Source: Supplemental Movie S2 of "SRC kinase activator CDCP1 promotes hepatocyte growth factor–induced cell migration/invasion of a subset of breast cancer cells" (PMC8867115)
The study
The authors use human breast cancer cell lines to test how CDCP1, a transmembrane protein that binds the kinase SRC, affects the response to hepatocyte growth factor (HGF) through its receptor MET. T47D cells have no detectable MET or CDCP1, so MET is introduced with a doxycycline-inducible system, with or without CDCP1.

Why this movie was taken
It belongs to a set of four on membrane dynamics. Movies 1 and 2 show T47D cells with MET but without added CDCP1; Movies 3 and 4 show cells with both. How Movie 1 differs from Movie 2 is not stated. Green is Lifeact-GFP, which labels F-actin. Single panel, live fluorescence time-lapse. HGF is used at 100 ng/ml in serum-free medium. The printed clock runs from -00:15:00 to 06:00:00; if hours:minutes:seconds, frames are about 1 min apart and zero is probably HGF addition. The legend instead says 1 h after HGF, so timing is uncertain. No scale is given.

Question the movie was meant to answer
How do the actin cytoskeleton and cell edges behave over time around HGF stimulation in cells with MET but no added CDCP1?

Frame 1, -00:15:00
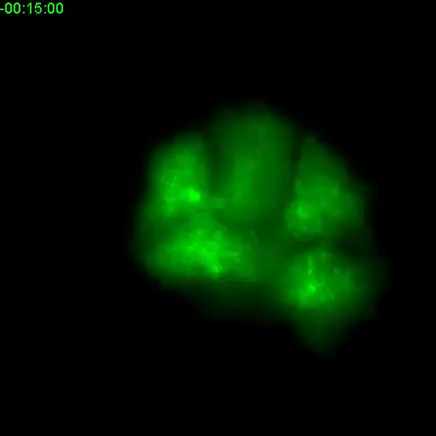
These T47D cells sit as a compact epithelial island of about five labelled cells, apparently at rest. T47D is a luminal breast cancer line whose cells normally stay together through E-cadherin junctions, tied to cortical actin. Here the cells also carry introduced MET, the receptor for HGF, but no added CDCP1. In other epithelia, HGF-bound MET dimerises, phosphorylates itself and recruits GAB1 and GRB2, feeding PI3K, ERK and Rac; Rac then drives Arp2/3 to build branched actin that pushes out lamellipodia and ruffles, sometimes followed by scattering. The movie asks how much of that edge response MET can produce without CDCP1 to engage SRC.

If the clock's zero is HGF addition, this is the baseline. Lifeact marks dense F-actin patches and short bundles inside several cells, probably microvilli, basal bundles or contact-associated actin, which cannot be separated in this blurred view. The outer margins are smooth and dim, with no distinct actin-rich lamellipodium, although one cell tapers to a faint point at the island's border. Dark seams between bright cells may be thin contacts, gaps or poorly labelled neighbours. Differences in overall brightness probably reflect Lifeact expression and cell thickness as well as F-actin. One frame cannot show whether the edges are moving.

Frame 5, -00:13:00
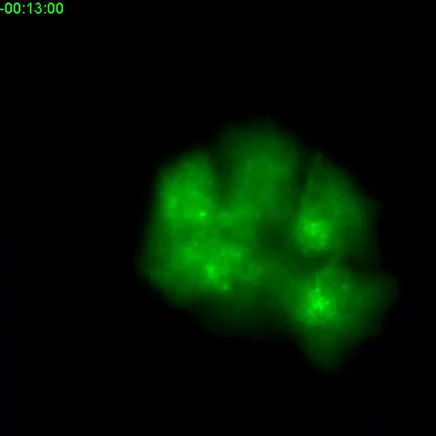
The cells remain a cohesive island with little net edge movement, while the F-actin inside them appears to rearrange within two minutes. In one cell the compact Lifeact patch shrinks to a small point, and in the cell beside it a broad dense area breaks into a few separate spots. Across the island, another cell's patch becomes rounder and more even, while its neighbour keeps a bright cluster. Such uneven change would fit ordinary cortical turnover, in which Arp2/3 and formins add filaments while cofilin severs old ones, typically over seconds to minutes. A focus shift could produce part of it, because the whole island is still sliding quickly across the field in these minutes.

All the cells move together and keep their spacing, which points to stage drift rather than migration. The outer margins keep their outline, including the tapered point, and no actin-rich lamellipodium forms. If zero is HGF addition, this internal change is baseline activity and should not later be credited to MET.

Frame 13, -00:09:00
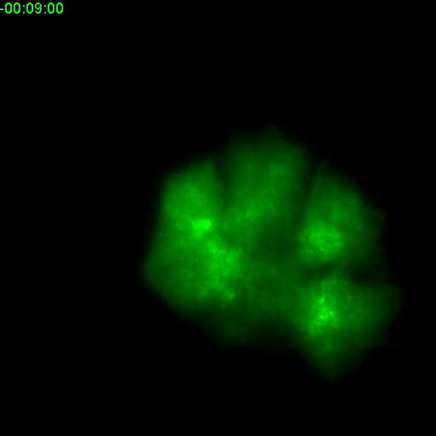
The cells keep their dense F-actin at the same sites, facing the island's interior, so these look like lasting cortical structures rather than brief bursts. The Lifeact patch that had shrunk to a point is broad again two minutes later and stays so, in the same position near the neighbouring cell. That neighbour's scattered spots also rejoin into one continuous dense zone, while the rounded patch across the island opens into a grainy mesh. Because several cells regain detail together, I now think focus caused more of the earlier shrinking and break-up than I allowed, though local filament turnover may add to it.

These sites could be microvillar or contact-associated actin held by steady assembly and disassembly, but this view cannot tell which. The outer corners look crisper without clear outward growth, and no lamellipodium or cell separation appears. If zero is HGF addition, the resting island maintains internal actin without spreading.

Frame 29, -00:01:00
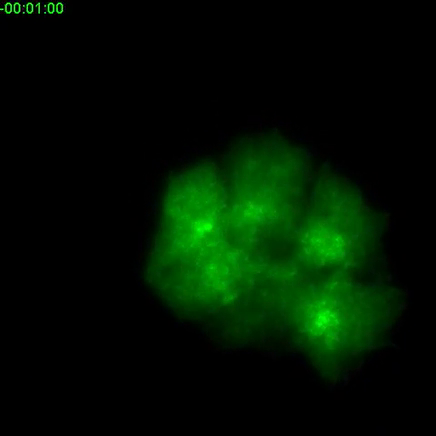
The cells are still remodelling their internal actin without moving their edges, and one of them now builds a new dense F-actin site. The cell at the top of the island, evenly labelled before, gathers Lifeact signal at its inner end; the patch emerges over about four minutes, then persists. A faint actin band also develops across the island's middle, while the lower-left cell's broad dense zone fades and the lower-right cell's irregular cluster becomes more compact.

Because some sites gain while another loses, a uniform focus shift is a poor explanation, although cells of different heights could still respond unequally to one. Local Arp2/3 or formin assembly, or myosin II gathering existing filaments, would fit this pace; Lifeact cannot separate them. These sites are therefore persistent but not fixed.

The margins keep their outline, with no clear lamellipodium or separation. If zero is HGF addition, such patches can form without added ligand.

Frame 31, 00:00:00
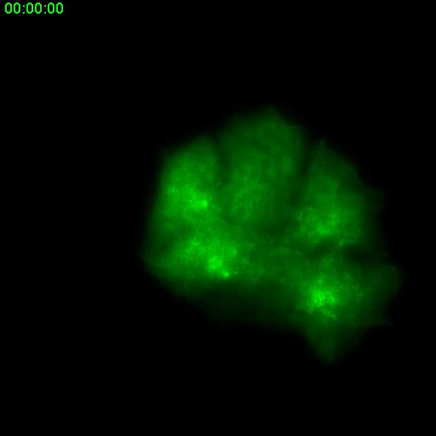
The island has been displaced as one piece within a minute, and the cells' internal actin pattern changes at the same time. Every cell keeps its neighbours, and the outer corners and tapered point travel together, so this is not migration. If zero is HGF addition, the jump probably comes from pipetting or pausing the stage, which would also shift the focal plane.

The top cell's dense patch spreads into a faint, fine mesh, the cell across from it loses its rounded patch for a looser network, and the lower-left cell's broad zone brightens again with two compact spots at its inner end. The dark hollow in the middle also becomes less distinct. A new focal plane could explain most of this. The top cell's patch therefore now looks less secure as newly built actin than I suggested.

MET could be phosphorylated within a minute of ligand binding in other cells, but no lamellipodium forms here, so I would not credit these changes to HGF.

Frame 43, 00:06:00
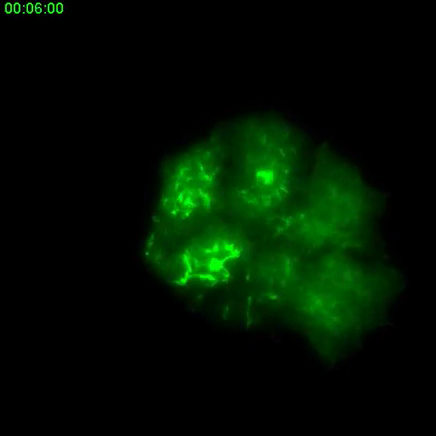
Three of the cells now gather F-actin into sharp ridges and clumps, probably ruffles on their upper surface. Little changes for about three minutes; then the two left-hand cells turn grainy, and by five minutes short, bright Lifeact folds appear in them and in the top cell, with fine actin streaks along the left border. A minute later the lower-left cell's spots have joined into thick, branching ridges around a dense clump, and the top cell's streak has become a compact patch.

If zero is HGF addition, this delay fits MET activating PI3K and Rac, with WAVE and Arp2/3 building branched actin; in fibroblasts, five minutes of HGF is enough to raise dorsal ruffles in most cells, and a compound that blocks PI3K suppresses them (PMC9140127). The two right-hand cells lose detail instead, so a focus shift probably contributes, but it would not easily explain ridges reshaping each minute.

Short streaks also appear in the dim lower area, suggesting a weakly labelled cell there. The island stays cohesive, and its outer margin does not advance.

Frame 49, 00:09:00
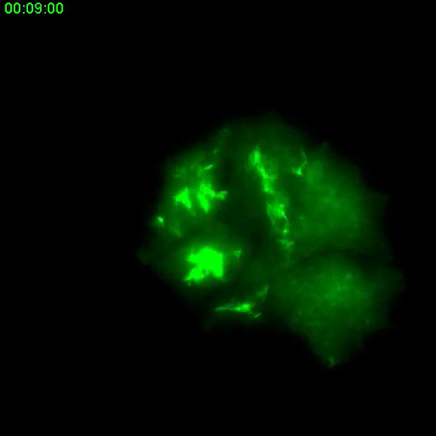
The responding cells are now merging their thin F-actin folds into fewer, larger masses, as expected of vigorous ruffling on the upper surface. In the lower-left cell, the branching ridges thicken within a minute and fuse by 8 minutes into a dense Lifeact clump, which persists; the signal there looks saturated, so its inner structure is lost. The upper-left cell gathers its mesh into one mass that then splits in two, while the top cell turns its compact patch into branching folds and then a long, irregular chain.

Such minute-scale reshaping strengthens the ruffle reading over focus change. Rac- and Arp2/3-driven assembly, with myosin II pulling folds together, is probable; ruffles can also close into macropinosomes, but none is resolved here. The weakly labelled lower cell forms a folded band, so it probably responds too.

The two right-hand cells stay largely smooth, perhaps through unequal MET levels or a different height. Apart from a faint point at the left border, the island's margin barely advances, and the cells remain together.

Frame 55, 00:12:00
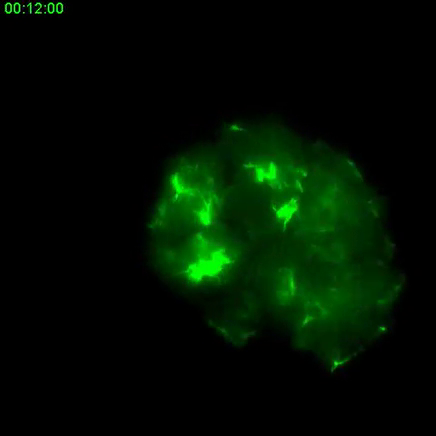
The F-actin response is now spreading to the slower cells and around the island's margin, and the island begins to spread slightly. The lower-right cell, smooth until about 10 minutes, forms short Lifeact streaks by 11 minutes, and then thin actin-rich segments appear along the outer borders of both right-hand cells, brightest at the lower tip. The weakly labelled lower cell loses its internal band while its free edge gains F-actin and bulges slightly outward. The island's projected area grows by about 4% within these three minutes, the first real outward movement. Small peripheral ruffles or early lamellipodia, as Rac and Arp2/3 activity at the free edge would produce, are therefore no longer limited to the left border. The cell bodies dim by about 15% meanwhile, as flattening cells would, or as Lifeact drawn into ruffles would; a lower focal plane could contribute.

The top cell's long chain breaks into two compact masses within two minutes, whereas the lower-left clump persists while changing shape, so the ruffles keep turning over. The right-hand cells therefore look delayed rather than unresponsive as I suggested, perhaps because MET levels or ligand access differ. The left tapered point is no longer visible, and the cells remain together.

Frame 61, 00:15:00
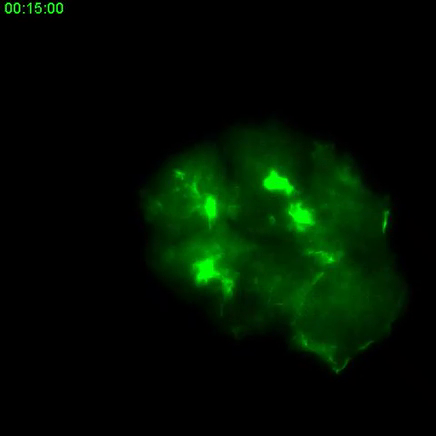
The cells are shifting from thin, branching F-actin folds to compact masses on the upper surface, while ruffles at the island's free edges come and go. The top cell's two masses become denser and smoother by 14 minutes and persist. In the upper-left cell, the outer mass thins to strands while the inner one condenses. The lower-left clump also tightens, then has a smaller clump beside it at 15 minutes. Ruffles folding back together, with myosin II gathering their filaments, would fit this, although saturation hides their structure. A small ring beside the top cell's masses could be a macropinosome, but it is seen only once.

At the margin, the weakly labelled lower cell's actin band withdraws inward and is nearly gone by 15 minutes, whereas the lower-right cell extends an actin-rich border around its tip. Such local, unsynchronised turnover suggests short-lived Rac and Arp2/3 activity rather than a stable lamellipodium. The left border bulges slightly, but the cells stay together.

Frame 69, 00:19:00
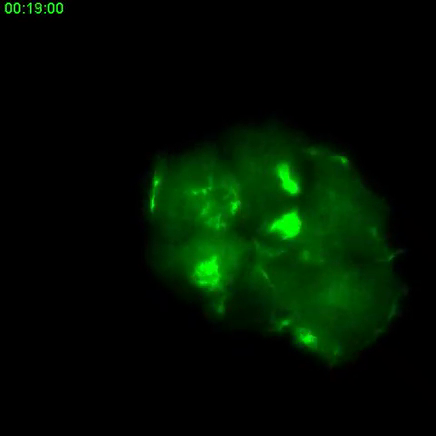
The cells keep cycling F-actin between compact masses and open folds, while short-lived edge ruffles break out at new places around the island. The lower-left clump opens by 17 minutes into a branching fold with a loop, then draws back into one grainy mass by 19 minutes, so compaction is reversible and not the steady shift I described. The upper-left cell disperses its dense mass into a broken ring of small clumps, roughly as a sharp actin-rich line appears along its outer border. That could mean Rac and Arp2/3 activity moving from the upper surface to the edge, but the timing is only suggestive. The loop and ring could be circular ruffles; neither visibly closes into a vesicle.

The top cell instead keeps its two masses, which only change shape. The lower-right cell loses its crisp tip border and gathers a clump just inside, while the upper-right cell gains actin at its upper corner and a small spike projects near the border between the two. No edge advances steadily, and the cells remain together.

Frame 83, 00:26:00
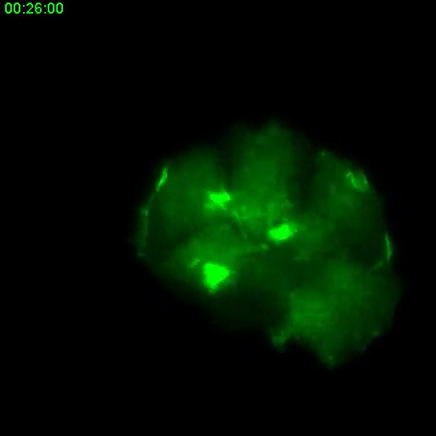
The responding cells keep reassembling F-actin masses on their upper surfaces while more of the island's free edge starts to ruffle. The top cell holds two dense masses until about 22 minutes; the upper one then opens into a fold, a thin strand links it to the lower, and by 26 minutes one mass remains. Myosin II could have drawn them together, or the upper one may have partly disassembled. The upper-left cell rebuilds a compact mass from its broken ring while actin also lines its outer border. This weakens my suggestion that Rac and Arp2/3 activity moves from surface to edge; both sites can be active together.

The left border now carries a longer, thin actin line over a slight bulge, and the upper-right cell forms a small loop at its corner, perhaps a curling ruffle. The weakly labelled lower cell, beside its border with the lower-right cell, pushes out a thin spike at 21 minutes that becomes a small hooked ruffle by 25. The lower-right cell loses its tip clump, so edge activity remains patchy. The clefts beside the top cell look darker, which could mean rounding cells, loosening contacts or a focus change, but no cell separates.

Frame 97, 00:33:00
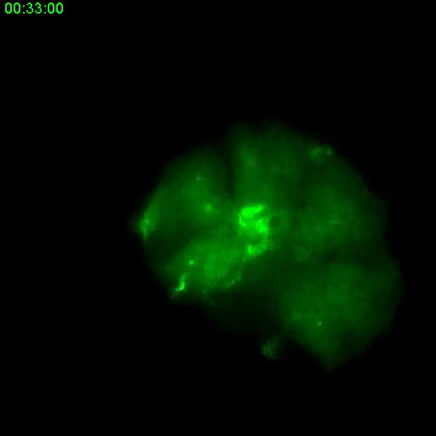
The two left-hand cells now lose their dense upper-surface F-actin and build ruffles at their outer edges, while ruffling continues in the top cell and at its border with the upper-left cell. The lower-left clump, the longest-lived so far, shrinks by 29 minutes and is gone by 31, leaving grainy spots toward its border and a sharp edge fold by 33. The upper-left mass shrinks to a small remnant by 28 minutes; fresh folds then appear at the foot of the cleft between it and the top cell, a separate faint spot stays behind, and a spiky ruffle forms at its outer border. This revives my surface-to-edge idea: a limited pool of actin or Arp2/3 may shift sites, though independent turnover is possible.

The top cell's mass opens into a ring within a minute, probably a circular ruffle, and collapses into folds by 29 minutes. These join the folds under the cleft and gather into one mass by 33, so the two cells' contributions cannot be separated. A small dark, faintly rimmed circle beside it, clear at 32 and 33 minutes, is a better macropinosome candidate than the earlier one.

Edge ruffles on the right-hand cells move or vanish, and the weakly labelled lower cell's hooked ruffle rounds up and fades. The island stays cohesive without steady spreading.

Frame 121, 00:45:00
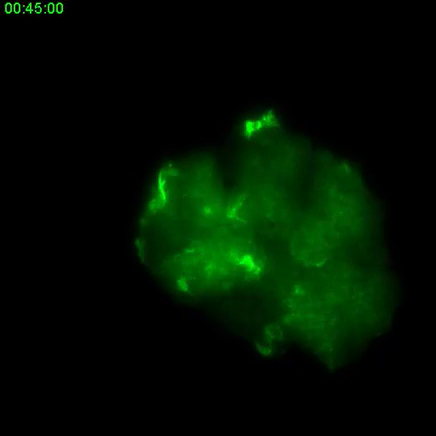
The top cell now moves its strongest F-actin assembly from its upper surface to its free edge, as the two left-hand cells did earlier, and the island reaches its widest spread so far. The central folds compact by 35 minutes and thin to a few strands by 43, while an actin patch appears at the outer tip at 39, sharpens into an arc and becomes a bright double ruffle, with the margin bulging outward. The sites overlap for several minutes, so gradual redistribution of Rac and Arp2/3 activity is plausible, but unproven. With several edges protruding together, the island's projected area stands about 6% above its value at 5 minutes.

The direction is not fixed: the lower-left cell's edge clump shrinks as a dense mass forms at its inner end by 43 minutes. The upper-left cell's ruffle reshapes and extends along its border, and the weakly labelled lower cell rebuilds looped ruffles.

The dark circle stays in place for about nine minutes, losing contrast from about 38 and barely visible at 41, compatible with a macropinosome that persists and then shrinks or leaves the focal plane. Notches beside the top cell deepen, giving a lobed outline, but every cell stays attached.

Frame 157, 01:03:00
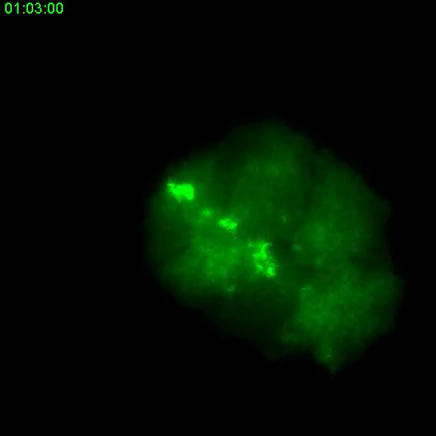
The cells now confine their F-actin assembly to a few interior sites, while most edge ruffles die away and the island rounds up. The top cell's double edge ruffle collapses into one clump by 48 minutes and is gone by 54 as the bulge draws back. The weakly labelled lower cell loses its looped ruffles by about 60 minutes, and the left border's small ruffles vanish too. A focus shift may hide faint edge actin, but not the outline change.

The remaining sites still cycle: the lower-left mass opens into a mesh at 51 minutes, condenses by 60 and loosens again by 63, while the upper-left edge ruffle folds inward into a dense mass. Local assembly thus continues even as fewer sites are active, perhaps because MET is being internalised or degraded, as in other HGF-treated cells.

The notches beside the top cell fill in, so they were reversible shape changes rather than the lasting contact loosening I raised. Cohesion, probably with cortical tension, prevails over spreading.

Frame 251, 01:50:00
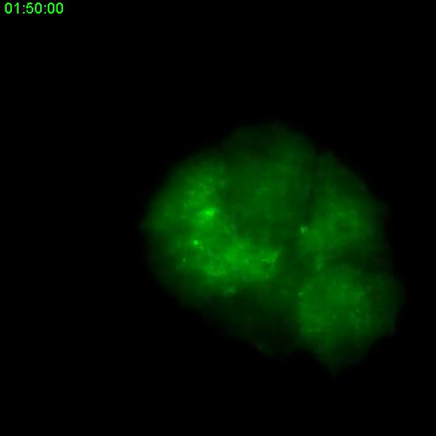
The cells now wind down most of their dense F-actin assembly, although single edges can still fire ruffles lasting minutes. The upper-left cell's edge mass breaks into spots by 71 minutes, leaves a small ring at 79 and then only a faint spot, last seen at about 90. The two interior masses first thicken and compact, then shrink unequally, loosen into a fibrous mesh by 102 minutes and end as a grainy patch. Lifeact's diffuse signal holds steady in these cells, so bleaching is unlikely; severing by cofilin as Arp2/3 input falls is probable. If zero is HGF addition, this decline would fit MET internalisation or feedback on its signalling, neither visible here; in HGF-treated corneal cells MET phosphorylation peaks near 30 minutes and tapers as the receptor is lost (PMC10622846).

The weakly labelled lower cell ruffles at its free edge from about 66 to 75 minutes, and the left border sends out a folded ruffle from 101 to about 106 before it is drawn back. Edge activity was therefore intermittent rather than lost, as I implied. The island also loses the rest of its earlier spread, ending close to its starting area. A small spot in the upper-left cell persists throughout, so it is probably a more stable structure. The cells do not separate.

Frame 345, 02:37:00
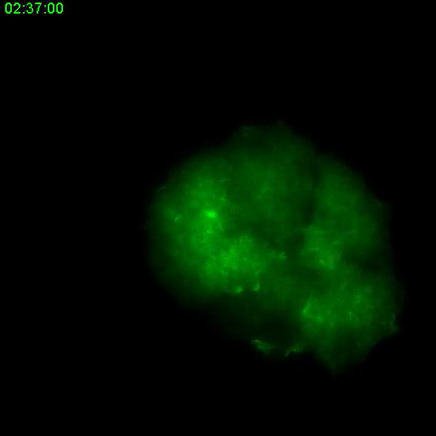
The cells now settle into low-level F-actin turnover: small sites keep firing, but none builds the large masses of the first hour. The weakly labelled lower cell ruffles most often, with an actin arc near its free edge at 118 minutes, a branched fold at 125 and a compact clump at 133. That edge is quiet at 141 and 149, then carries two folded ruffles at 157. Repeated firing along one edge suggests that Rac and Arp2/3 can still be locally reactivated, perhaps by residual MET signalling, although basal ruffling is possible. The winding down I described is therefore a drop to weaker, intermittent activity.

The lower-right cell repeatedly gathers F-actin at its inner border, including a small loop at 141 minutes. Small spots also recur where the lower-left cell meets the lower cell, probably contact-associated actin or tiny ruffles over the seam. The upper-left cell's stable spot remains. The outline hardly changes, so these protrusions retract without producing spreading or separation.

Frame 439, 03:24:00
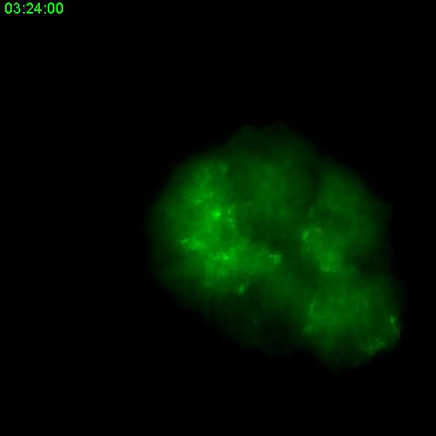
The lower-right cell now takes over as the most active edge and begins to move its outer corner outward, while the weakly labelled lower cell gives only brief ruffles. The lower cell's two ruffles merge and shrink to a spot by 165 minutes; a small spike at 177 becomes a rounded fold at 181 and a faint streak at 189, and a separate fold appears near the seam with the lower-left cell at about 200. The lower-right cell forms a compact clump at its outer corner at 173 minutes, loses it by 181, then builds a sharp fold from 185 that enlarges into a dense ruffle at 196. By 204 minutes this has broken into thin pieces along the border, but the margin there keeps the ground it took, adding roughly 1% to the island's area. Rac and Arp2/3 probably fire locally and then switch off, with cofilin dismantling the filaments. That ruffle is denser than the weak, small-site activity I described, so the capacity for strong bursts remains.

The left-hand cells regain grainy F-actin patches from about 189 minutes. The spot at the lower-left cell's seam is present in every view, favouring contact-associated actin over repeated ruffles. Elsewhere the outline moves little, and the cells stay together.

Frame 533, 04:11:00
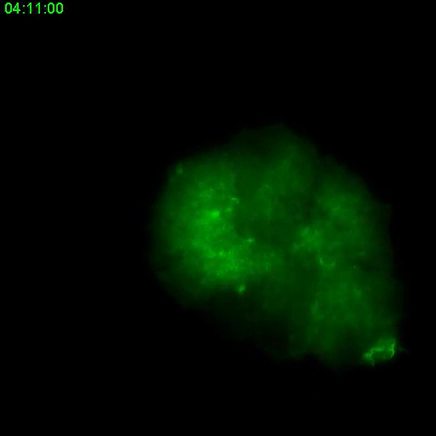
The lower-right cell now keeps one outer corner active for the whole interval, rebuilding its ruffle instead of switching off as I suggested. The thin F-actin pieces there line the border at 212 minutes, gather into a folded clump by 227, become dense by 235 and open into a looped fold at 251, with a fine spike beyond it. The margin draws back partway as the clump gathers, then passes its earlier position, so by 251 minutes the ground gained at this corner is about half again what it was at 204. Sustained local Rac and Arp2/3 input, partly offset by filament disassembly and rearward folding, would fit; residual MET signalling is possible but not shown.

Elsewhere, bursts stay short. The upper-right cell forms a dense clump at its inner end at 227 minutes that has faded by 231 to 235. The weakly labelled lower cell resumes edge activity, with a streak at its outer side at 212 and a small ruffle at 243 that then fades. The seam spot persists throughout, as contact-associated actin would. The island stays cohesive without general spreading.

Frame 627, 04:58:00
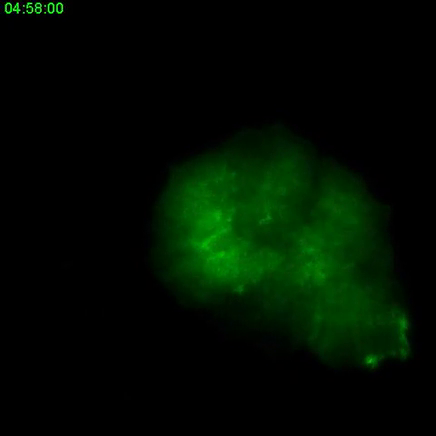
The lower-right cell continues to turn its persistent ruffling into net advance, while the neighbouring lower cell's free edge withdraws. The looped fold becomes a dense clump by 259 minutes, tightens at the tip by 275 and opens into thin strands along the border by 283. By 298 minutes, actin lines a squared-off corner, with a separate clump on its lower side and a dimmer, probably thin, zone between them. The ground gained at this corner since it became active grows by roughly 70% within this interval, to about 3% of the island's area; drift is not the cause, since the cells' interiors stay aligned. Sustained Rac and Arp2/3 input, perhaps with new adhesions, could let protrusion outlast retraction here; adhesions are not labelled.

The weakly labelled lower cell ruffles briefly at 259 to 267 minutes, then its margin draws in, mostly between about 267 and 294. The loss nearly matches the corner's gain, so the island changes shape without enlarging; contraction of the lower cell or a pull from its advancing neighbour could each explain it.

An actin-rich line grows along the lower-right cell's border with the upper-right cell at 283 and 290 minutes, then fades, perhaps a brief contact-associated ruffle. The lower-left cell gathers straighter bundles, possibly contractile fibres or folds. The cells stay together, so one corner extends without scattering.

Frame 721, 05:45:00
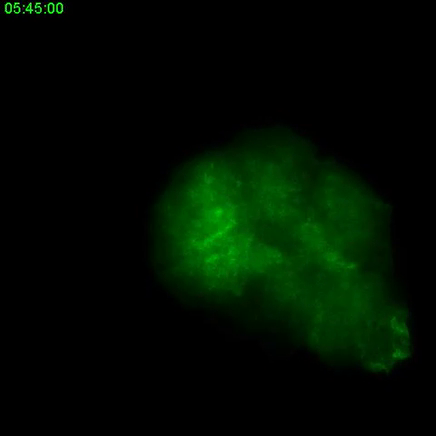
The right-hand cells now run a half-hour burst of F-actin assembly around their shared border, while the lower-right corner retracts partly and then regains and slightly extends its ground. A Lifeact mesh appears at the upper-right cell's inner end by 306 minutes, regroups into a dense patch by 321, branches along the border at 329, then shrinks to a faint streak by 345. Local Arp2/3 assembly followed by disassembly would fit, as ruffles over the seam or as junctional actin. The border line I called brief recurs at the same place, which favours a contact-linked site.

At the corner, the cell gives up about a third of its gain by 306 minutes and narrows to a dense tip by 313. It re-extends a folded lower edge from 321, overshoots near 333 and ends a little beyond where it stood at 298. The advance I described is thus held through a cycle of protrusion and retraction, as a ratchet of ruffling and intermittent adhesion might allow. The lower cell's withdrawn margin does not recover.

The lower-left cell's straight bundle lasts throughout, favouring a contractile fibre over a fold. The seam spot fades, but the cells stay together.

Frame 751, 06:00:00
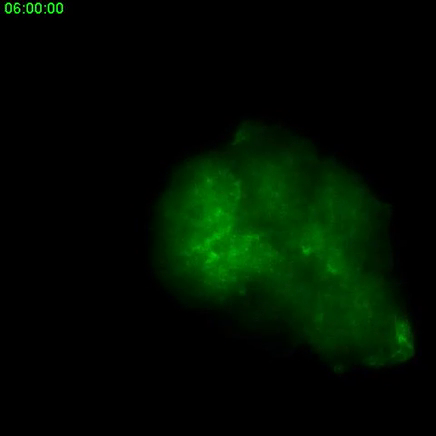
The cells end the movie still ruffling locally, and the top cell reactivates a free edge that had long been quiet. A faint actin line appears along its outer margin at 353 minutes, gathers into a small ruffle by 357 and moves to its left shoulder, where the edge bulges slightly by 360. The lower-right corner changes form every two or three minutes, from mesh to sharp edge line, oblique band, paired clumps and dense patch, yet the outline it has won is held with little further gain. Fast local Rac and Arp2/3 bursts with rapid disassembly would fit the turnover, while some adhesion must be holding the corner out; neither is labelled. The right-hand cells' shared border lights up again in separate spots, so that burst was not over.

The lower-left cell's bundle curves and turns beaded, which weakens my contractile-fibre reading; a fold is again plausible.

Across the movie, these MET cells without added CDCP1 ruffle repeatedly, spread slightly and transiently in the first hour, and later extend one corner as a neighbouring margin withdraws, but they never scatter. Whether CDCP1 would change that requires Movies 3 and 4, and uncertain HGF timing limits attribution to MET.

